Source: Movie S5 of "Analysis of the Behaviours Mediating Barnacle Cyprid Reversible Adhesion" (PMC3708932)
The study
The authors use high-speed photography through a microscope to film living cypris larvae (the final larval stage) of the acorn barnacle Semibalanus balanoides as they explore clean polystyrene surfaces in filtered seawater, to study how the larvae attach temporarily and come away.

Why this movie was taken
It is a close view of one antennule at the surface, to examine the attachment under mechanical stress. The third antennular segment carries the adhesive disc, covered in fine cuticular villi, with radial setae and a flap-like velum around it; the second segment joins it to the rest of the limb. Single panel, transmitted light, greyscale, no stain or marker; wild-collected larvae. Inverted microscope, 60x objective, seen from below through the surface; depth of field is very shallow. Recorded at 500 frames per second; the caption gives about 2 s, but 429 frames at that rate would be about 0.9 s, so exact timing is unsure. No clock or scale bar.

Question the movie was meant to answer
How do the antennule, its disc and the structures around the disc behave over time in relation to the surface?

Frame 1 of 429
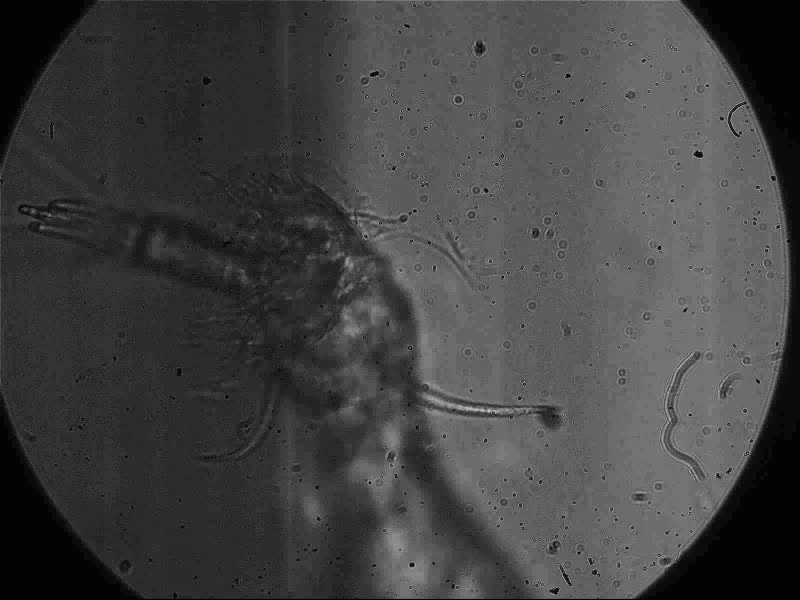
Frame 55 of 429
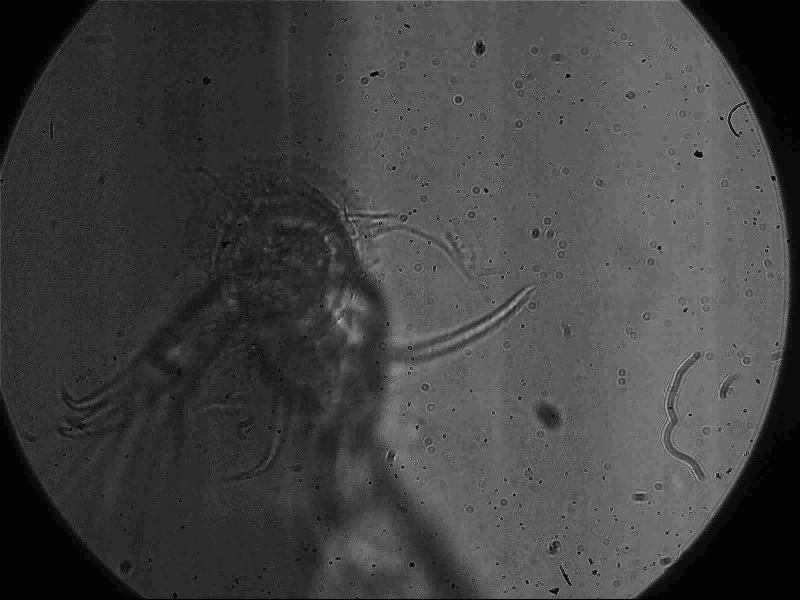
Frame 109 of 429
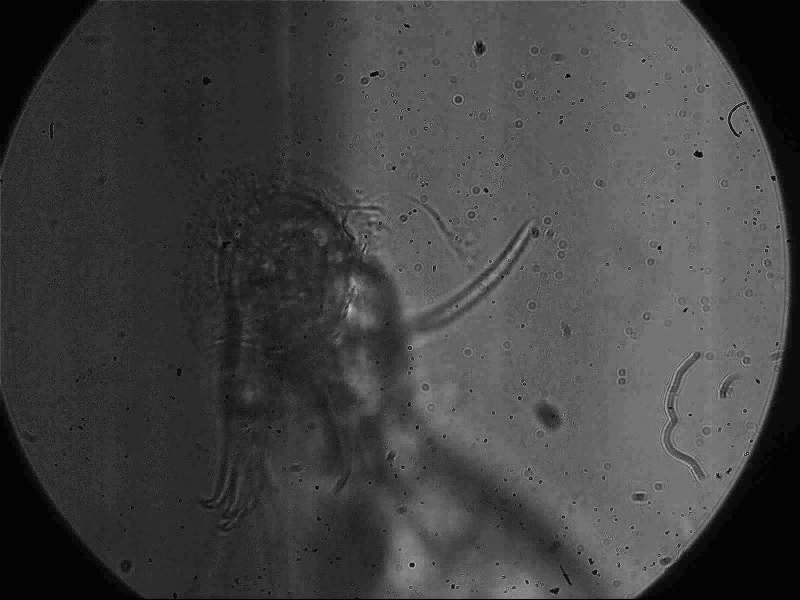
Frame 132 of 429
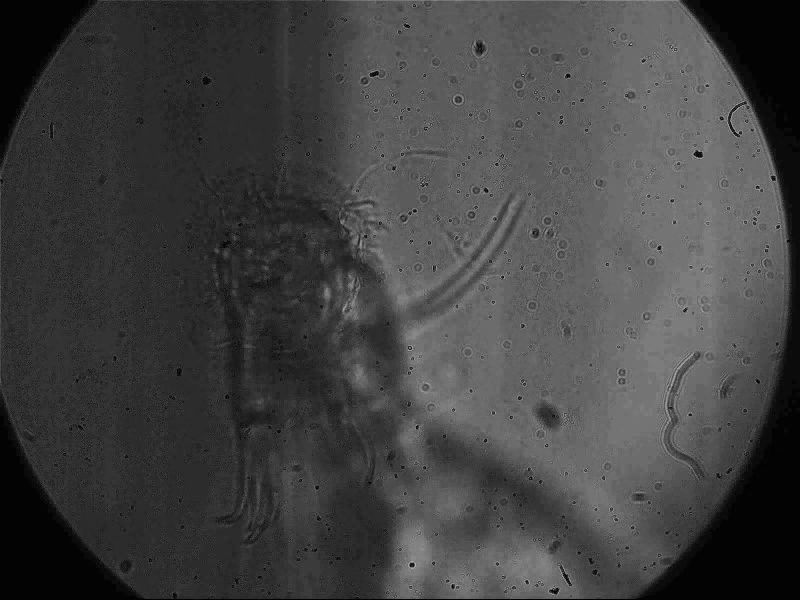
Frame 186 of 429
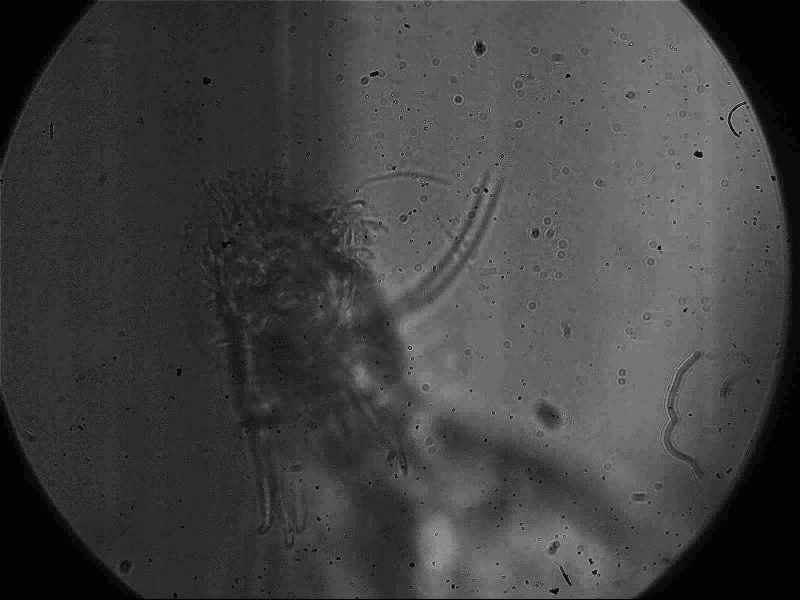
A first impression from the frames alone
The proximal limb turns through roughly a right angle over a disc end that does not travel. Seen: the long seta turns steadily toward the disc end by roughly 90 degrees, and the hooked seta on the other flank turns in the same sense. The rim barely moves. The long seta keeps a similar apparent length and stays fairly sharp, which argues for rotation about an axis close to normal to the surface rather than tilt through focus. Inference: such a large turn needs a compliant zone above the disc, rotational creep of the adhesive, or a swivelling disc. If the hold is rotationally weak but strong in shear and tension, the larva could pivot and survey without letting go.

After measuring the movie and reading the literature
Barnacle larva's limb twists over its stuck foot
In one movie, a barnacle larva's limb swings roughly 60 degrees around its adhesive foot before the foot lifts, as its authors already report, but two bristles at the foot's edge leave their starting places long before that, contrary to the caption.

A walking barnacle larva grips with a soft, hairy disc at the end of its antennule. In this movie the limb swings a long way around while the disc stays nearly in place. The first reader proposed a turn of about 90 degrees, a compliant zone, adhesive creep or a swivel, and pivoting as a way to survey without letting go.

What is missing comes first. There is no contact imaging and no force measurement, so the mechanism and the surveying role are untested. The case is one antennule in one animal, and none of the four other movies opened clearly repeats it.

The swing itself is real. The long seta's chord turns 83 degrees and the hooked seta turns the same way. These markers exaggerate: in frames 1-37 the long seta turns 31 degrees while its socket and flank hardly turn. The flank and socket turn 36-49 degrees, the second-segment edge about 60. The turn also stalls mid-movie, so it is not steady.

Texture in the disc face turns the same way, by 33-36 degrees by flow and 40-46 by a second method. This overlaps the flank. By the first reader's own test, it counts against twist above the disc, if that texture is the contact face. Three results urge caution: the shear movie gave up to 10 degrees of wander, long-interval matching gave opposite signs, and the textured plane could lie above the contact.

The source paper already reports the main point. Figure 2C-D shows this movie, and the text gives 70 degrees about the pivot of the attached disc before peeling, crediting villi with limiting slip. My second-segment value is roughly consistent.

One detail differs. The caption says velum and radial setae keep their original contacts until detachment. Both rim setae that I could follow, 2 of 2, leave their starting places early. One bows from about frame 76 and flips between frames 112 and 116; the tip of the other draws back by frame 130. The disc lifts only at about frame 405-413. The face turns fastest around the same time. Staged yielding at the rim would explain this, but a seta tip may move without the villi slipping, and order of cause is unknown. Searches found nothing closer than the source. This is a published observation with a modest correction to its caption.

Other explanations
1. Twist mainly within the third segment above a non-turning disc face: about 10%. Against: two methods find the face turning 33-46 deg, overlapping the flank. It survives if the texture is not the disc face.
2. The whole disc, rim included, swivels rigidly by the full limb angle: about 10%. Against: one rim seta bowed with its tip nearly in place and then snapped. For: face and flank rotations overlap.
3. Setae hinge and the third segment does not turn: under 5%. True in part for frames 1-37; contradicted later by flank flow, socket bearing and face texture.
4. Tilt through focus producing apparent rotation: about 10% as the main cause. Seta length varies 139-167 px, so some tilt is allowed.
5. Tracking or codec artefact: under 5% for the limb, which is visible by eye; higher for the exact face angle because of the S4 wander.

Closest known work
PMC3708932, the source, opened: same movie, same rotation, same compliance idea. Left over: two rim setae that do not keep their places, a measured face rotation, and a staged rather than steady turn.
PMC9254672, passages opened: walking fire-coral barnacle cyprids; no torsion over an attached disc in the passages read.
PMC5361150, passages opened: stalked-barnacle adhesive glands; no such motion in the passages read.
PMC5046945, abstract from search only: shear-sensitive stick-insect pads; different animal and loading.
Lagersson and Hoeg 2002 on antennulary biomechanics was seen only as a reference, so earlier reports there cannot be ruled out.

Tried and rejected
Direct matches of the face between distant frames went against my reading: 55 to 342 gave -32 deg at correlation 0.25, and 109 to 147 gave -12 at 0.36. Static dirt was left in one image of each pair there. With dirt removed from both and short steps, the chained match gave +40 and +46. Its weakest step, frames 101-121 at lag 20, has correlation only 0.31 and contributes 12 deg; the lag-10 chain gives 8 deg for the same interval.
S4, expected to show little rotation, wandered 0-10 deg. The bootstrap interval of 33-37 deg leaves out this systematic error.
Template similarity for seta release failed its control: an empty patch fell from about 0.7 to 0.2-0.4. Timing therefore rests on the frames, which also moved my earlier estimate of release from about 119-123 to 112-116.
A faint streak near (450,250) is present in frame 1 and after the limb lifts, so it is not a seta tip left behind.
Second-segment edge angles jump between bands in frames 80-392 and were not used there.

